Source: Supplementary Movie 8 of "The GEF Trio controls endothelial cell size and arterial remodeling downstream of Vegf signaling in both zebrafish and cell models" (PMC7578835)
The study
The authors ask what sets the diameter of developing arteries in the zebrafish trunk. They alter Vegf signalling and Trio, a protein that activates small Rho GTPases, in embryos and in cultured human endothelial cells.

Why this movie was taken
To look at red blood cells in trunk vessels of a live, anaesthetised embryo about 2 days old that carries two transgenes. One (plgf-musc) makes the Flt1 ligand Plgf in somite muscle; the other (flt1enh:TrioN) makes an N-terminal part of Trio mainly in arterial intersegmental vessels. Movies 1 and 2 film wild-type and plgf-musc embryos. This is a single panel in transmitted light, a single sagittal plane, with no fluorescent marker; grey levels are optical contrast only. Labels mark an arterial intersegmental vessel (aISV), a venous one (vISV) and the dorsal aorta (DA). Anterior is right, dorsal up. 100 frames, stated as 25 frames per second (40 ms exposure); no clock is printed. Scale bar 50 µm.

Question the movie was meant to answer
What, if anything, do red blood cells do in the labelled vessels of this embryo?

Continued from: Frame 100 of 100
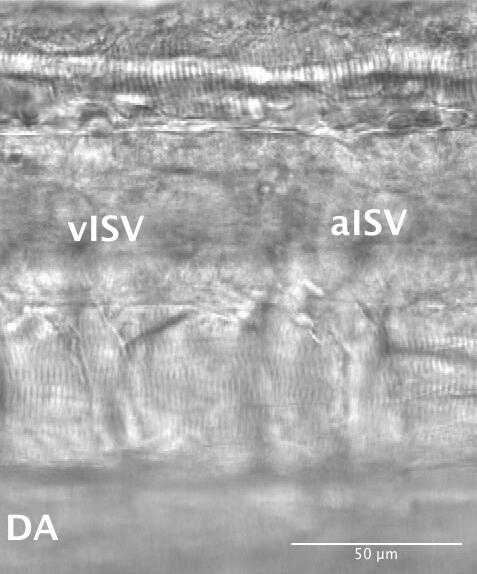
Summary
The heart drives blood from the dorsal aorta up the aISV, posteriorly along a dorsal longitudinal vessel and down the vISV. Red cells follow this whole path throughout the movie. About twenty pass the aISV's upper bend in 4 s, and individual cells can be followed from the aISV base to the lower vISV, about 200 µm in 1.0–1.3 s. One more cell joins from the anterior side of the dorsal vessel.

Flow pulses every 12 frames, about 0.48 s or 125 beats per minute. In the slow phase aISV cells climb at about 25–80 µm/s and aortic blood looks patchy. In the fast phase they reach about 250–350 µm/s and smear, and the aorta looks smooth. vISV cells descend at about 170 µm/s on average.

A second dorsal vessel, perhaps the opposite-side partner (the pair is bilateral at this age, PMC8977097), carries a few cells anteriorly at 0–70 µm/s, with stalls and one brief reversal.

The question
Red cells move dorsally through the labelled aISV and ventrally through the labelled vISV, so both are open, connected and perfused. Frames 87–92 show the aISV best; frames 17–23, 46, 54–60 and 91–97 show the vISV, where cells are faint and out of focus. Aortic blood moves in the same rhythm, but its direction is unreadable.

The wild-type and plgf-musc embryos of Movies 1 and 2 also circulate red cells through aISVs and vISVs. About six cells pass the wild-type aISV in 4 s, one at a time or in pairs; the plgf-musc aISV and this one often carry groups. The wild-type embryo pulses at a similar rate, but the plgf-musc one about half as often, so one embryo each cannot show what TrioN changed. That needs replicates matched for heart rate, with measured lumen diameters.

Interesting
1. Peak aISV speed, about 250–350 µm/s, is below published 2-day systolic medians of about 770–1,040 µm/s (PMC9251365). A wide lumen, anaesthesia or blurring of the fastest cells could explain this. Confidence in the difference is moderate, in any cause low. Faster imaging with lumen diameter and heart rate across all genotypes would test it.

2. Cells entering the aISV base are sometimes staggered across it (frames 16–17), while at the bend they go in file, as ovals, rings or edge-on rods. The base may be wider than one cell, letting flattened cells turn. Confidence is moderate for the width, low for turning, because focus alters contrast. Light-sheet imaging of labelled cells and endothelium would test both.

3. Cells in the second dorsal vessel stall or slip back as some pulses arrive (frames 11–14 and 81–84), while the labelled loop speeds up. Pressures at its two ends may nearly balance, making it a watershed. Confidence is moderate for the timing, low for the cause. Tracking in both dorsal vessels with simultaneous heart recording would test it.

